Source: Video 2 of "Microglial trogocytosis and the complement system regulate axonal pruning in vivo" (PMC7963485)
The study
The authors use two-photon imaging in living albino Xenopus laevis tadpoles to study microglia and their relation to retinal ganglion cell (RGC) axons in the developing optic tectum.

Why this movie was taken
It is a functional check on whether the cells labeled by IB4-isolectin are microglia. Alexa 594-conjugated IB4-isolectin, injected into the third ventricle, is red; RGC axons expressing eGFP are green. A laser injury was made in the neuropil by repeatedly scanning a region of about 10 × 10 µm at high power (710 nm, 10 s). The damaged tissue is autofluorescent; the paper does not say in which channel. No drug treatment is described. Real-time imaging in this paper used immobilized stage 46-48 tadpoles and z-stacks with 1 µm steps, every 6 min. The clock is HH:MM and reads 10:42 near the end; whether zero is the moment of injury is not stated. The file opens with a title card. Scale not stated.

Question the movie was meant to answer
What do the IB4-isolectin-labeled cells do, if anything, after a local laser injury, and does the injured area change over time?

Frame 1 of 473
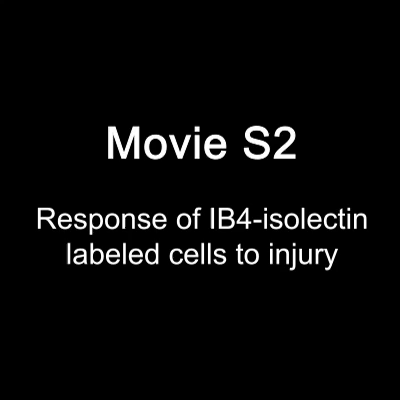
The living system is the optic tectum of a Xenopus tadpole, where retinal ganglion cell axons enter the neuropil, branch and synapse onto tectal dendrites. These axons carry eGFP, so they outline the tissue in which the injury will be made. Among them live the brain's resident phagocytes, microglia. IB4-isolectin binds galactose-containing sugars on the microglial surface, and cells reached by the ventricular injection can also take it up, but binding alone does not prove identity, because the lectin also marks endothelium and other macrophages in many species.

The experiment therefore asks for behavior. In mouse and zebrafish brain, damaged cells release ATP and related nucleotides; microglia sense these through purinergic receptors, extend processes toward the source within minutes, and may then migrate and engulf debris. If the IB4-labeled cells are microglia, they should converge on the small laser lesion, and its autofluorescent debris might shrink or be carried off. Shrinkage alone would be weaker evidence, since autofluorescence can also fade or disperse.

The tissue's state is still unknown: this frame is only the title card, showing no axons, labeled cells or lesion, so neither a resting baseline nor a response can be judged yet.

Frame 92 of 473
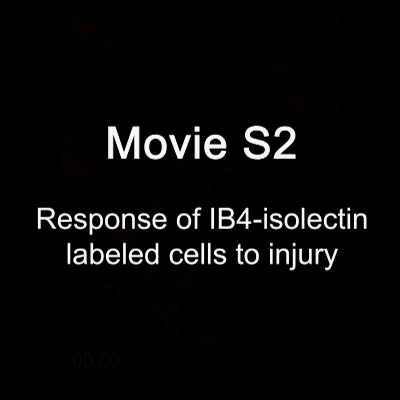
The tectum has not yet been followed through any biological time: its first image is only beginning to show through the title card, with the clock at 00:00, so the emerging signal is an editing fade and not cells taking up label. A very faint, thin branching line is probably an eGFP-expressing RGC axon, and several dim, separate patches are probably IB4-labeled cells. If so, these cells start out dispersed through the tissue, as expected of microglia, which in other vertebrate brains each patrol their own territory. It is too faint to tell their shape, whether they have processes, or where the lesion lies. Because zero may fall before or after the laser injury, this arrangement cannot yet be called a resting baseline.

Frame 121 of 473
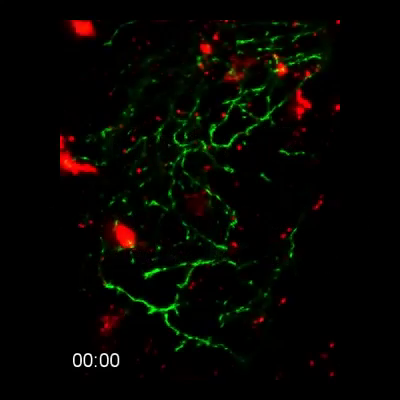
The tectal neuropil is now fully visible at 00:00, so this is a starting arrangement and not yet a response. RGC axons form a branched, beaded arbor; the beads are probably varicosities, where presynaptic sites often form. The IB4-labeled cells are spread around it: a compact, rounded cell beside the arbor, an elongated one at the tissue edge and a cluster among the upper axons. None is massed at one site. The many small IB4 spots are too small to be whole cells and may be labeled vesicles, debris or cell processes.

No injured area can be identified. A dim, irregular patch lies amid the axons, but its signal is almost entirely in the IB4 channel, and a similar dim patch lies among the upper axons. Both are more likely faintly labeled or out-of-focus cells than damaged tissue, although autofluorescence cannot be excluded. Whether zero falls before or after the injury therefore stays open; gathering of cells at one place would be the test. Yellowish flecks in the rounded cell could be ingested axon material or autofluorescent granules, but overlap in depth would look the same.

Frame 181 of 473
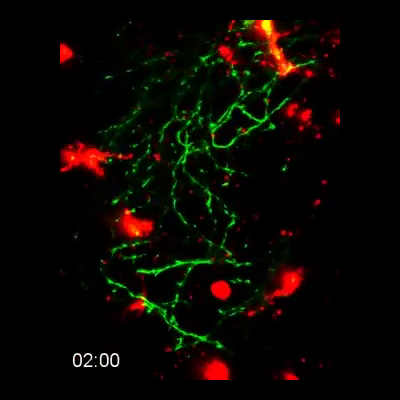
The IB4-labeled cells behave like motile, surveying microglia, but they have not gathered at one site. The cell beside the arbor keeps its body nearly in place while it pushes out a process by 00:12, enlarges or remodels it until about 01:36, then draws it back by 02:00. The cell at the tissue edge extends a long process from about 01:00 and becomes branched. Such cycles probably reflect actin-driven probing. Others crawl bodily: a compact cell appears at one side at 01:06, changes shape at each time point, and lies rounded within the lower arbor by 01:30, if it is the same cell throughout.

The dim patch amid the axons is gone by 00:18. The similar patch among the upper axons brightens at 00:36 into a lobed cell and dims again by 01:12, as expected of cells passing up and down through the imaged depth, so neither patch looks like a lesion. From about 01:06, a strongly double-signal structure enters the upper axons and by 02:00 is elongated with side processes. It could be a microglia carrying eGFP-positive or autofluorescent material, or damaged tissue contacted by a cell. The main axon branches persist, arguing against widespread injury.

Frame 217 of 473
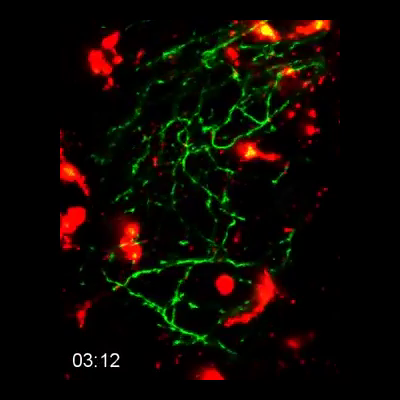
The IB4-labeled cells keep migrating as well as probing, still toward no shared target, so they look like mobile microglia in unprovoked tissue. One comes into view as a dim body at the side of the tissue from about 02:24, is sharp by 02:42, probably having moved up or down into the imaged depth, and reaches the upper arbor by 03:12, apparently trailing a process. The cell beside the arbor stays put until 03:00, when it extends a process among nearby axons; by 03:12 its body is two-lobed and displaced the same way, suggesting process-led movement. Others enter, branch or withdraw at separate places, while the round cell barely changes, so not every labeled cell is equally active.

The double-signal structure in the upper axons shortens and becomes compact between 02:24 and 02:48. That favors a cell carrying eGFP-positive or autofluorescent material over fixed damage. The newcomer has a similar mixed-signal core, possibly ingested material, though overlap could mimic it. The main axon branches persist; upper fibers come into view, perhaps through a depth shift. No lasting lesion is identifiable yet, so injury may still lie ahead.

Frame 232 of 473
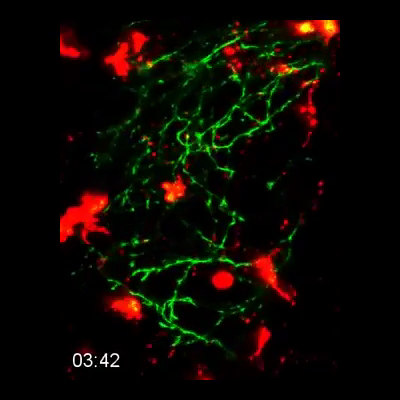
The IB4-labeled cells are now crawling across the axon arbor at speed, still without a common destination. The newcomer stretches along an upper axon by 03:30, leaves it by 03:36 and rounds into a lobed body by 03:42. The two-lobed cell crosses the fork in the lower arbor by 03:36, following the direction its process had taken. Both probably work their way between axons by actomyosin contraction, but in this flattened view they could also be passing above or below them. They keep mixed-signal flecks as they go, which favors carried material.

As the second cell crosses that fork, the link joining the two eGFP branches disappears and is still missing at 03:42. The cell may have pulled the branch aside or removed a piece of it; a shift in depth could also hide the link.

The round cell is not inert: it opens into a ring with a side lobe at 03:18–03:24, then closes, perhaps around a large vacuole or engulfed object. Its neighbor retracts its long process and extends one in another direction, a reversal of polarity. No lesion is apparent.

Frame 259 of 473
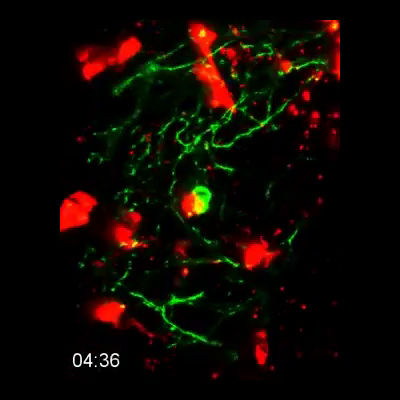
The tectum has probably just been injured, making the first four and a half hours a baseline of surveying. Between 04:24 and 04:30 an intense, partly hollow spot appears among the axons, mainly in the eGFP channel, and persists at 04:36. Its sudden onset fits autofluorescent laser damage better than axon growth.

It lies against the central IB4 cell, which had been alternating between branched and compact shapes there. Their overlap could mean contact, early engulfment or damage to the cell itself; since the cell was already present, it is not evidence of recruitment. A large cell that began entering from the upper edge by 04:18 now stretches deep into the arbor toward the spot, but it set out beforehand. In the lower arbor, the round cell moves toward its branched neighbor by 04:30, and by 04:36 the two share one outline.

The axon branch on the right of the spot disappears and the horizontal branch below thins, while the upper arbor holds. Both were already fading by 04:24, before the spot was seen, so a depth shift or earlier unseen damage may contribute. The two lower branches whose link had vanished lie end to end again at 04:18, so that link was probably hidden or displaced, or regrew. Convergence must now be judged from here.

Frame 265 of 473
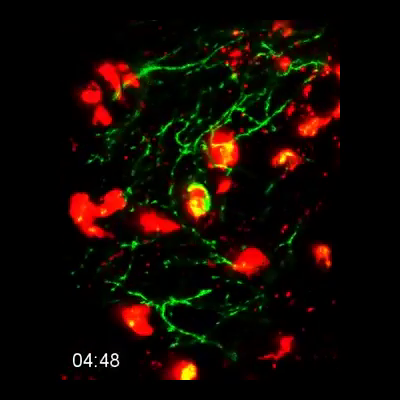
The IB4-labeled cells now behave as expected of microglia sensing damage: their movements, scattered before, turn toward the lesion from several sides, and between 04:36 and 04:48 the IB4-labeled area within about three lesion widths roughly quadruples. The large cell from the upper edge pulls in its long body by 04:42, then lies compact just above the spot by 04:48. A cell on the left advances at each time point with a tapered front pointing at the lesion, a newcomer on the right moves inward with another behind it, and the upper-left group shifts inward. A diffusing cue such as ATP, which directs microglial process movement through P2Y12 receptors in other work [PMC7769883], probably steers them, but none is measured here. Cells near the lower edge show no clear approach.

At the lesion, the IB4 signal goes from lying beside the bright material to overlapping much of it. The central cell is probably wrapping around or ingesting debris, though overlap in depth or a laser-damaged cell could look the same. The axon branch curving past the left of the lesion and the upper arbor persist while the branch on the right stays missing, so any axon damage looks local. The lesion has not clearly shrunk.

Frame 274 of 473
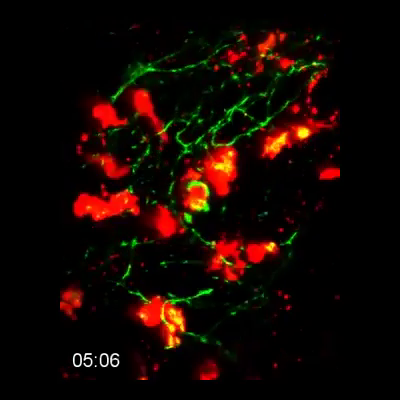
The IB4-labeled cells are now converging on the lesion from nearly all sides, as expected of microglia following a damage signal. The large cell above pushes a blunt lobe down until it nearly touches the injury, and the tapered cell on the left closes in with its leading end. The cell from the right edge covers roughly two lesion widths in 18 minutes, passing an axon branch that remains. The upper-left group separates, with one cell sending a long process inward. A lower-edge cell advances to the fork of the lower arbor, so the approach I found lacking there has begun, probably as the cue spreads or slower cells polarize.

At the lesion, bright material forms an open rim around IB4 signal, and a small piece lies apart below it from 05:00. This could be debris broken up by phagocytes, or simply spreading; clearance is not yet clear. Axons uncovered as the large cell moves off are intact, so the cells appear to pass healthy branches without removing them.

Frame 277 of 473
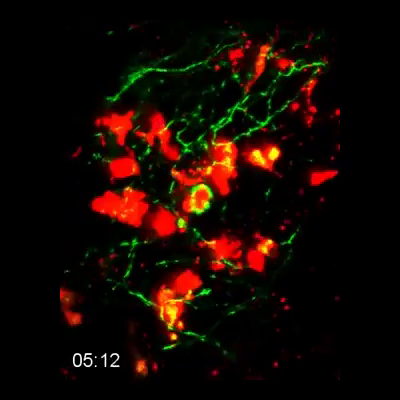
The IB4-labeled cells are crowding inward, and one may have begun collecting debris. The small piece that had separated from the lesion now sits against the tip of the left-hand cell, with IB4 signal around it. That fits capture by the cell, though the cell could simply have moved up to it or overlap it in depth.

A curved, patchy arm of IB4 signal spreads over the top of the lesion, probably a process of the large neighboring cell, though it could belong to the central one. The cell behind the left-hand one draws up its rear, and the upper-left cells branch and push inward. At the lower fork, the IB4 cell that had been lying beside it moves past the axons toward the injury, overtaking the mixed-signal newcomer that had joined it, so the cue still seems to be acting at these distances.

The lesion's bright rim closes into a nearly complete ring around an IB4-positive core. An engulfing cell should lie outside its debris, so this weakens my wrapping interpretation: the core could be a laser-damaged cell or a cell inside a hollow lesion. The lesion has not clearly shrunk.

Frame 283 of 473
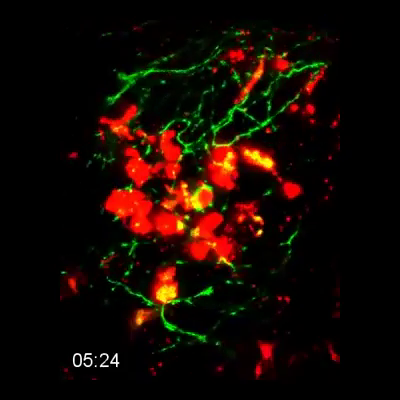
The microglia-like cells are now forming a tight ring around the lesion, and the fastest are crawling there whole, not just sending processes. By 05:24 IB4-labeled area within about three lesion widths is roughly ten times its level before the spot appeared, while the outer tissue holds about a third of what it had at 04:36, so cells have truly redistributed. The cell that passed the lower fork leaves its mixed-signal neighbor behind by 05:18 and joins two cells already below the lesion; by 05:24 they form a three-lobed cluster. The right-edge cell keeps advancing and becomes branched, and the left group packs closer, while the mixed-signal cell stays at the fork, so the response is still uneven.

The small piece stays at the left-hand cell's tip and gains IB4 overlap, strengthening the case for capture. The lesion's rim thickens on its left, and a chain of bright flecks trails from it into newly patchy IB4 signal. This may be debris being pulled away; the main body is only modestly smaller.

The axons of the lower fork stay joined beneath the mixed-signal cell, but the branch above them, toward the lesion, is now only fragments, lost or out of depth.

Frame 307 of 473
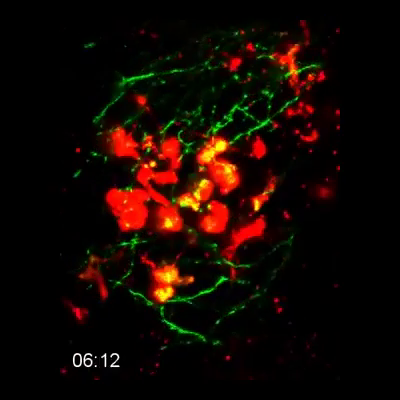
The microglia-like cells have shifted from gathering to handling the damaged material, and the lesion is now breaking up. Its ring widens by 05:36, opens into an arc and a separate lobe by 05:48, and by 06:12 is a few smaller clumps almost entirely overlapping IB4 signal, with a bright area roughly a third below that just after injury. This is the first convincing reduction, probably by phagocytes pulling debris apart and ingesting it, though fading or collapse of the damaged tissue could contribute.

The small piece gives better evidence for uptake: it moves from the tip of the left-hand cell into its body and stays there, as expected of a phagosome being drawn inward. Just below the lesion, a cell curls into a kidney shape, perhaps a forming phagocytic cup.

Recruitment is no longer uniformly inward. A mixed-signal cell slides beneath the upper axons and compacts above the inner group, whereas one cell of the lower cluster becomes triangular, separates and stretches away. The mixed-signal cell remains at the lower fork, where the axons persist. The branch curving past the left of the lesion is less secure: it is beaded by 05:48 and faint by 06:12, so it may be degenerating, or be hidden by the crowding cells.

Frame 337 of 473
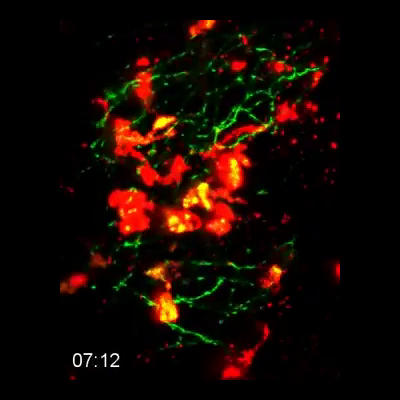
The microglia-like response has split into two populations: an inner group stays and works on debris, while several cells leave. The stretched cell below the lesion draws out trailing processes by 06:30 and reaches the tissue's lower edge by 07:12. A mixed-signal cell on the right also moves away, and the one above the inner group migrates back into the upper axons still carrying bright material. That cargo predates its arrival, so it need not be lesion debris. Fading or local saturation of the damage cue could release such cells, yet another joins the large cell at about 07:00, so some attraction probably persists.

The lesion's remains are reshaped more than cleared: the clumps link into an arch and persist. The cell just below and left gains several bright inclusions, probably phagosomes, though overlap remains possible, and sends a lobe into the dark gap beneath the arch. The kidney-shaped cell's hollow faces that gap, which holds only small flecks, weakening my phagocytic-cup reading.

The axon branch on the left of the lesion breaks into faint beads and is not visible by 06:54, while the upper arbor persists. Degeneration with removal of the pieces would fit, but a depth shift could also hide it.

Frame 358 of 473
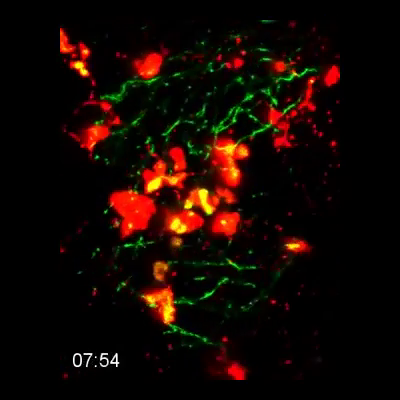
The system has settled into a steady phase around the lesion: the inner microglia-like cells hold their places, while outer cells still come and go. Attraction has not ended, because the mixed-signal material that went back into the upper axons turns round. It rounds up by 07:24, separates with an IB4-labeled partner from the upper-left group by 07:30, and joins the inner group by 07:48. At 07:36 it appears as several rounded bodies, which could be cargo-filled vacuoles in a thin cell or fragments of a dying one; its final union could therefore be contact or engulfment. The rest of that group branches and withdraws toward the tissue edge.

The lesion's arch barely changes, so clearance is slow or stalled. The large left-hand cell shows fewer bright inclusions, possibly through phagosome acidification and digestion, though strong IB4 signal could mask them. The upper cell crosses an axon bundle that remains continuous, so not every branch a cell passes is lost.

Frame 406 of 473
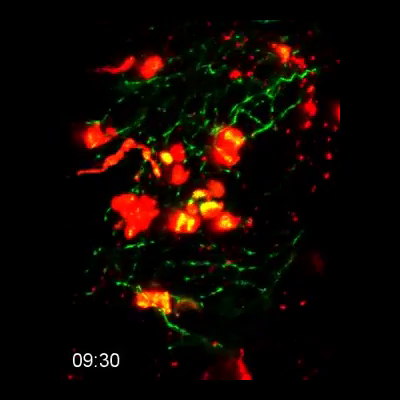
The microglia-like cells are holding the lesion in a slow clearance phase, while one of them turns from working there to leaving. The cell above the lesion that carries bright material stretches until 08:24 with that cargo at its lower end. By 08:42 the cargo is a compact oval beside it, against a neighboring IB4-labeled cell, and it stays there while the first cell draws out a long, thin process away from the lesion by 09:30. The cell may have shed its cargo or passed it to its neighbor, but two cells sliding past each other in depth could look the same.

The lesion's arch changes to a small upper clump and a separate short bar. The two cells just beneath keep bright inclusions, which suggests continued uptake, but much material remains. The large left-hand cell barely moves, and the lobed cell to the upper right rounds up, probably ending its migration. Farther out, cells still probe: one pushes a process across an upper axon and withdraws it, leaving the axon continuous.

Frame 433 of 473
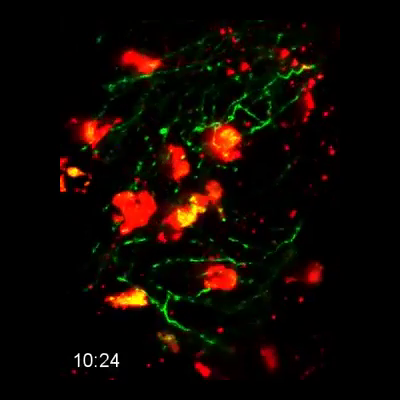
The lesion is now being visibly consolidated and probably taken up, while another of the cells working on it leaves. The short bar, still separate at 10:06, merges with the upper clump by 10:12; by 10:24 they form a narrow streak continuous with the inclusion-filled cell below, almost all of it overlapping IB4, with a few fragments to one side. From 10:00 to 10:24 the bright area of these pieces together falls by roughly 40 percent. This is the clearest reduction yet and favors phagocytosis, although compaction or overlap in depth could contribute.

The cell beneath the lesion on the right extends a process outward by 09:48, pulls its body after it, and lies rounded among the lower axons by 10:24. Its bright inclusion has dwindled, perhaps digested, shed or left behind.

The oval cargo was not passed to the neighbor: at 09:36–09:42 it sits at the trailing end of the departing cell, then lags a little behind it and rejoins it at the tissue edge, so a thin connection probably remains. The mixed-signal cell slides off the lower fork, whose axon branches are still joined.

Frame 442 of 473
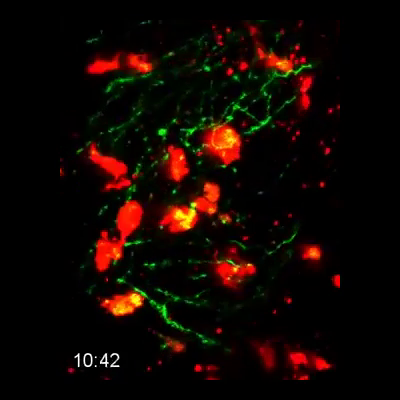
The microglia-like cells are concentrating the lesion material while exchanging positions around it. By 10:30 the streak contracts: most bright material lies within the cell just below the lesion, leaving a small bright bead and several rounded, mostly IB4-positive bodies above. It stays there to 10:42 as the side fragment dwindles, as expected if debris is being drawn into phagosomes, though overlap in depth is not excluded.

The large left-hand cell, nearly still for hours, now mobilizes. It extends a tapering process away from the lesion through 10:36, then by 10:42 forms two lobes joined by a thin neck. This probably shows its contents squeezing forward during migration; division, or two closely packed cells separating, could look the same. The outer lobe contains a mixed-signal inclusion, so digestion may have been less complete than I suggested.

Meanwhile, an upper-left cell elongates, branches inward and shifts its body toward the inner group, so arrivals continue alongside departures.

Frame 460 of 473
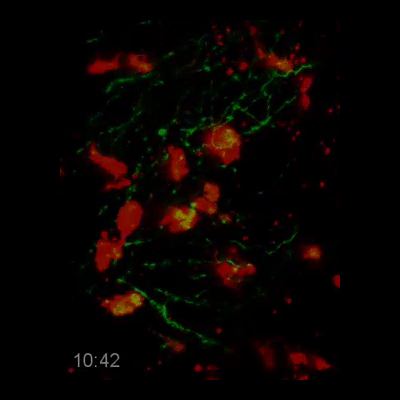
The tectum has not advanced beyond 10:42: cells, axons and clock dim together without changing shape, so this is a closing fade and not debris clearance or loss of label.

In this last state, about six hours after the probable injury, most lesion material lies within or over the IB4-labeled cell just below the original site, with a small bead beside it. Its bright area is still about two-thirds of the lesion's at first appearance, so the damage has been compacted and probably partly engulfed but not fully removed. The left-hand cell is still two lobes joined by a neck, leaving migration, division or two adjoining cells unresolved.

Overall, the labeled cells surveyed, converged from several sides after the injury, handled its debris and in some cases left. The upper arbor persisted, but axon branches beside the lesion were lost from view. That behavior strongly supports a microglial identity, although other macrophages could act similarly, and overlap in depth or fading autofluorescence could account for part of the apparent clearance.

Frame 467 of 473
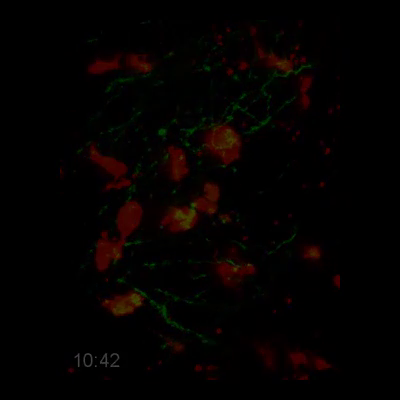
The tectum shows no new biology here: the clock stays at 10:42, and the IB4-labeled cells, RGC axons and lesion material all dim together while keeping their shapes and contacts, so the closing fade is simply continuing. The loss of signal therefore says nothing about digestion of debris or about the health of the axons.

The recording thus ends with the response unfinished. The cell just below the original injury still holds or overlaps most of the lesion material, with the small bead at its edge, and the left-hand cell's two lobes are still joined by a neck. Whether the phagocytes would finish clearing the debris, and whether the remaining cells would disperse back to surveying, cannot be judged from this movie.

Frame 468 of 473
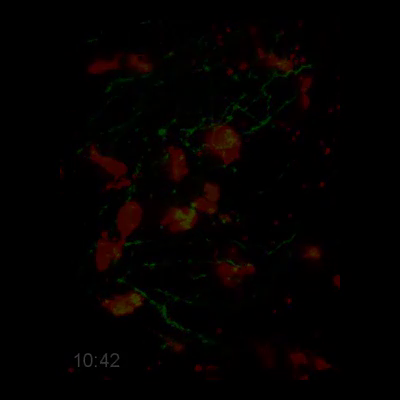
The tectum does not change over this interval: the clock still reads 10:42, and every IB4-labeled cell, axon branch and piece of lesion material keeps its shape and contacts while all of them dim together, so this is the same final time point fading out.

The end state therefore stands as described. Most of the lesion material still lies within or over the cell just below the injury site, with the bead between it and the rounded bodies above, and the left-hand cell's two lobes remain joined by their neck. With no further biological time recorded, the movie cannot tell whether that material is fully enclosed in phagosomes and being digested or partly lying above or below the cell, nor whether the two lobes belong to a migrating cell, a dividing one or two neighbors.

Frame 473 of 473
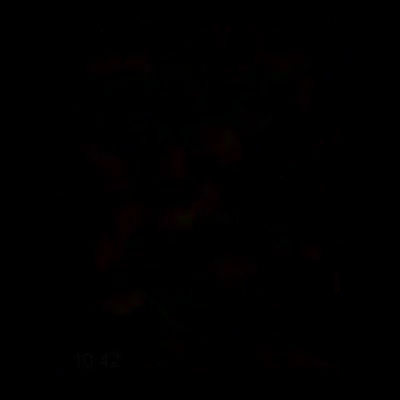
The tectum does not change in this last interval: the clock stays at 10:42, and the closing fade takes the thin RGC axons below visibility before the bulkier IB4-labeled cells only because they are dimmer, so this is not axon loss or late debris clearance.

The movie's answer therefore rests on the 10:42 state. About six hours after the probable injury, the IB4-labeled cells have converged on the damage, and its bright material has been compacted, mostly within or over the cell just below the site, but not eliminated. Directed recruitment and apparent debris uptake make microglia the best reading, and phagocytosis probably accounts for much of the lesion's change. The movie does not identify the attracting signal, and without a depth view or a lysosomal marker it cannot show that the material was fully enclosed or digested.

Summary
The labeled system is tectal neuropil, in which microglia-like cells move among branching RGC axons, sense tissue damage and handle debris. From 00:00 to 04:24, IB4-labeled cells stay dispersed, extending processes or crawling toward no shared target. An intense spot, probably the laser lesion, appears between 04:24 and 04:30. Cells then approach from several sides, bodies as well as processes, and ring it by 05:24, when IB4-labeled area nearby is about ten times its earlier level; a diffusible cue such as ATP probably guides them, as in other vertebrate brains. The lesion's rim opens and breaks into clumps between 05:36 and 06:12, while a small piece passes into a neighboring cell. From about 06:00 some cells leave, others arrive, and an inner group stays while debris is slowly reshaped. From 10:06 to 10:42 the remaining material merges and contracts, mostly within or over one cell. The upper arbor persists, but axon branches beside the lesion fade from view. The closing fade adds no biology.

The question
IB4-labeled cells converge on the injury, contact it and probably engulf debris. The movie answers the recruitment part clearly if the bright spot is the lesion: frames 121–253 show dispersed surveying, 256–259 the probable injury, and 265–283 convergence within about an hour, far beyond any gathering seen beforehand. In injured Xenopus tectum, IB4-labeled microglia have also been found around the injury by 3 h [PMC9323330]. The injured area also changes clearly, fragmenting by frame 307, persisting through 406, and compacting in 433–442, but about two-thirds of its bright area remains. Phagocytic clearance is answered only partly, because depth overlap, fading autofluorescence or collapse could contribute. The behavior strongly supports microglial identity without excluding other macrophages. This is one lesion, with its own baseline but no sham-scanned control.

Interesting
1. Several cells carry mixed IB4/eGFP-channel inclusions before the probable injury (03:42). They could be routinely taking up RGC axon material; I am moderately unsure. Uniform bleed-through is unlikely, because equally bright IB4 cells lack the second signal, but autofluorescence could match. Imaging tadpoles without eGFP, and RGCs expressing a pH-stable membrane or presynaptic fluorophore, would test this.

2. Some cells leave from about 06:00 while debris remains and others arrive. Departure is fairly certain; its cause is not. The cue may fade, or cells may differ in sensitivity or become loaded. Photoconverting single cells, imaging an extracellular ATP sensor and blocking purinergic receptors would separate these.

3. Axon branches beside the lesion disappear at different times: one on its right between 04:12 and 04:36, starting before the spot is visible, and one on its left between about 05:48 and 06:54, under crowding cells. The later loss could be degeneration followed by phagocytosis, which would mean the harm to axons spreads beyond the scanned spot. Confidence is low, because a depth shift could hide thin branches; full z-stacks with a membrane-labeled axon would show whether they break, are eaten or are only out of view.

